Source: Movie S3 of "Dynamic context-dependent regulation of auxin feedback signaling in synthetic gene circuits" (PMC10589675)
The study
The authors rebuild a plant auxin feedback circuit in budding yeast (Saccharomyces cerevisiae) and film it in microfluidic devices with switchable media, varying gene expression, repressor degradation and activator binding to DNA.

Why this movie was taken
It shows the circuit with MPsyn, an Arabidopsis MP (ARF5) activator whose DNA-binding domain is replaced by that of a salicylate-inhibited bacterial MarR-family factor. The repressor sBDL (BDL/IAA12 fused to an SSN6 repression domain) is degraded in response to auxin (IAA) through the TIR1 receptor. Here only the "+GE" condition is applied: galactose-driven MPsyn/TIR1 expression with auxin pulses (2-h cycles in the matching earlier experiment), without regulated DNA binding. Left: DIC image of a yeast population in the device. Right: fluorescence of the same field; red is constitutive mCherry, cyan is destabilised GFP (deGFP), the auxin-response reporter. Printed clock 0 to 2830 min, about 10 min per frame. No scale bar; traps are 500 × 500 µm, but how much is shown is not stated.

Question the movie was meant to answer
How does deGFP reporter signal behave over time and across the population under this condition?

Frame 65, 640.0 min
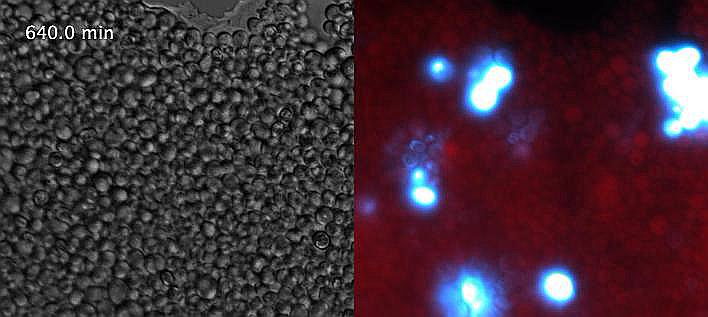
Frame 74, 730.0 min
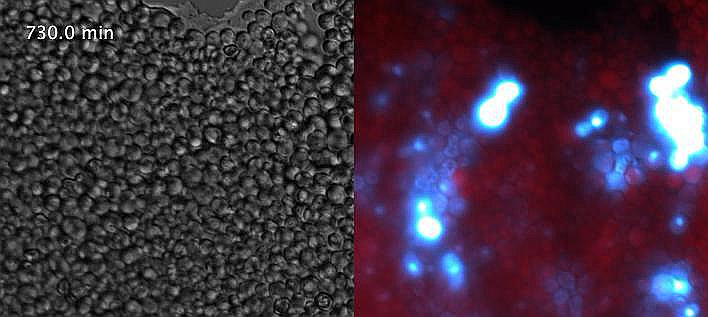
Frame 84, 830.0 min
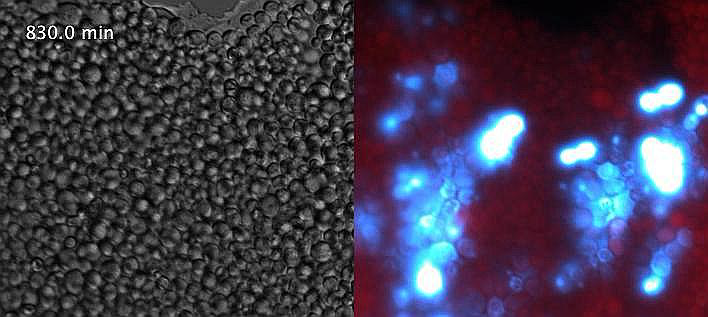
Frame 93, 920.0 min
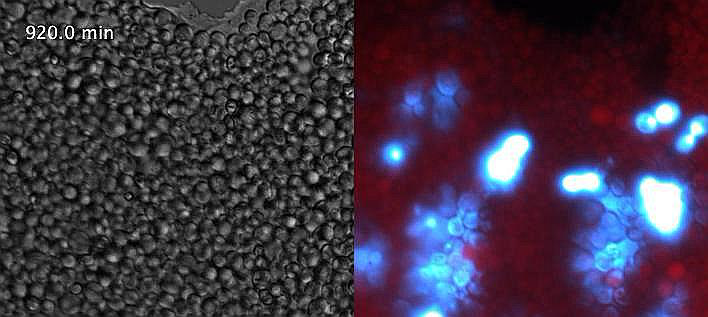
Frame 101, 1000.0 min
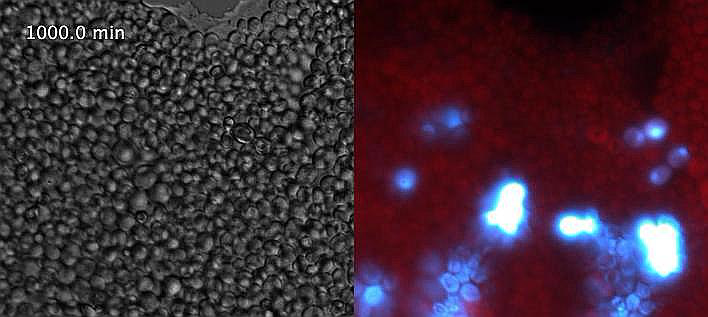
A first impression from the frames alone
The strongest deGFP expressers seem barely to divide while the colony around them expands. Seen: the first saturated pair stays two-lobed from 640 to about 970 min and gains further lobes only from about 1000 min. Over that time its distance from the top of the field grows more than twofold. The pair to its right stays two- or three-lobed for about 5 h. The lone cell at 400-640 min and the isolated left-hand cell at 2020-2420 min remain single blobs. Weak responders, in contrast, usually form rosettes or files of many cells. Established: a bud shares its mother's cytoplasm, so progeny of a saturated cell should begin bright. Inference: very high activator or reporter output may slow growth (burden or activator squelching). Slow growth would reduce dilution of MPsyn and deGFP and help keep the cell on. Such growth feedback could explain the hours-long persistence without any special failure of sBDL recovery, and the notes do not consider it. Counter-evidence: the edge cluster at 480-640 min and the merged lower-left cells near 2660 min are saturated and multicellular, and saturation blurs cell number.

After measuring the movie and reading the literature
Some of the brightest yeast cells stop budding
In yeast carrying a plant-hormone gene circuit, 8 of 12 very bright objects followed by hand across four movies stayed single for about 3 to 26 hours, and 4 of those 8 measurably swelled, but whether strong expression causes this was not tested.

The test that would settle this, budding of saturated cells against dark neighbours, was not run, and no activator-free control exists. What follows concerns twelve hand-picked bright objects in four movies: eight stayed single and four were or became multi-lobed.

In the main movie the first saturated pair keeps two lobes from 640 to about 960 min over two large DIC cells, then gains lobes. The second pair holds until about frame 107. Cells C and D are each one round cell that enlarges. Cells E and F stay single but fade without swelling. Flow in the same field gives a colony doubling time of 350-440 min, so the first pair missed only about one doubling. Saturated deGFP is found in 44 of 842 large circles and 38 of 3499 smaller ones, a ratio of 4.8 against 0.87 for mirrored fluorescence. Most large circles are not saturated.

Movie S4, nearly one layer thick, is clearest. In 3 of 3 cells followed, the saturated cell stayed single. One, normal-sized while faint, more than doubled in area and stayed bright for about 17-18 h. A second was already large while nearly dark, then stayed bright for 20 h in place, or about 26 h if the cell that later shifts is the same. A third dimmed within four frames with altered DIC texture; death is inferred. S1 has one single bright cell that does not swell. In S5 neither of two objects stayed unchanged, and S2 has saturated multicellular masses. Strong expression therefore does not always go with arrest.

The proposed mechanism, slow growth reducing dilution, cannot be decided. C, D and the first S4 cell gained volume at roughly colony pace while bright, which speaks against it. The second S4 cell grew about half as fast, and the first slowed later, which speaks for it. Large size came before saturation in 2 of 4 swelling cells; in one it did not and in one it is unclear. Faint expression came first in all four, so prior activator load is possible. Plasmid loss or excess, activator toxicity and old age all remain open as triggers.

In the parts read, the source paper shows only population traces in Figs. 1 and 2 and the appendix. Its ratio correction, said to discard non-growing cells, would not remove bright ones (inference). Oversized arrested yeast are known, though with impaired induction. What remains new is a small, uncaused observation: some very bright circuit cells are single and swelling, a caution for reading persistent deGFP.

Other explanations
1. First reader's growth feedback, high output slows growth and lowers dilution (about 20%). Against: while bright, C (about 435 min), D (about 330 min from f214) and S4 cell 1 (about 430 min, f86-f158) doubled volume, assuming spheres, not far from colony rates of 350-440 min (main) or about 400 min (S4, f1-f43 only). For: S4 cell 2 was slower (about 835 min over f206-f270) and S4 cell 1 nearly stopped after f158. So growth was near colony pace in 3 of 4 cells for a time, and slow in the rest. S4's later colony rate was not obtained. 2. Activator (MPsyn) toxicity starts the arrest (about 15% as trigger): size ratios are higher in MPsyn movies, but S5's control is 1.7, scaling and field differ, and no activator-free movie exists. 3. Plasmid loss, excess or retention (about 25% as trigger): circuits are on up to three selectable plasmids; losing the URA3 sBDL plasmid could remove both repression and growth. Untested; integration status not stated. 4. Old large mothers (about 15% as trigger): age unknown; S4 cell 1 began normal-sized. 5. Artefact of saturation, focus or merging (about 15%): likely for rosettes and edge clusters; unlikely for C, D and the S4 cells, where DIC shows one round cell at the fluorescent edge. Trigger figures overlap with the best explanation and do not sum to one.

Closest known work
Nearest opened: PMC6386581 (passages only). Same: budding yeast that grow large without dividing, linked to senescence. Differs: arrest was imposed by mutation or pheromone, and induction of GAL1 and other genes was impaired in oversized cells, while here some large cells are the brightest. What is left as new: spontaneous single, swelling, very bright cells in this auxin circuit (4 cells measured). Abstracts only, not opened: PMC6095599 (centromere copy number raises size through G1 delay), PMC7673788 (GFP protein burden), PMC6744273 (ageing yeast arrest in G1 before death), PMC4557116 (slow-growing isogenic yeast), PMC9518899 (growth feedback and bistability, theory), PMC4232608 (DNA circles kept in mothers).

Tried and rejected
Lobe counting as cell counting: unsafe, replaced by DIC overlays. Backtracking cell C by template matching drifted several pixels; re-read by eye, so identity before about f30 is only probable. Circle fits for E were unstable. S1 enrichment dropped (2.0 against control 1.9); S5 weakened by control 1.7; S2 interval includes 1. Late S4 colony growth was requested after the call limit and did not run. Dark-neighbour budding, the first reader's refuting test, was not run and no calls remain. Budding was read by eye every 2-3 frames, every 10 frames in the long S4 series, so brief small buds could be missed.

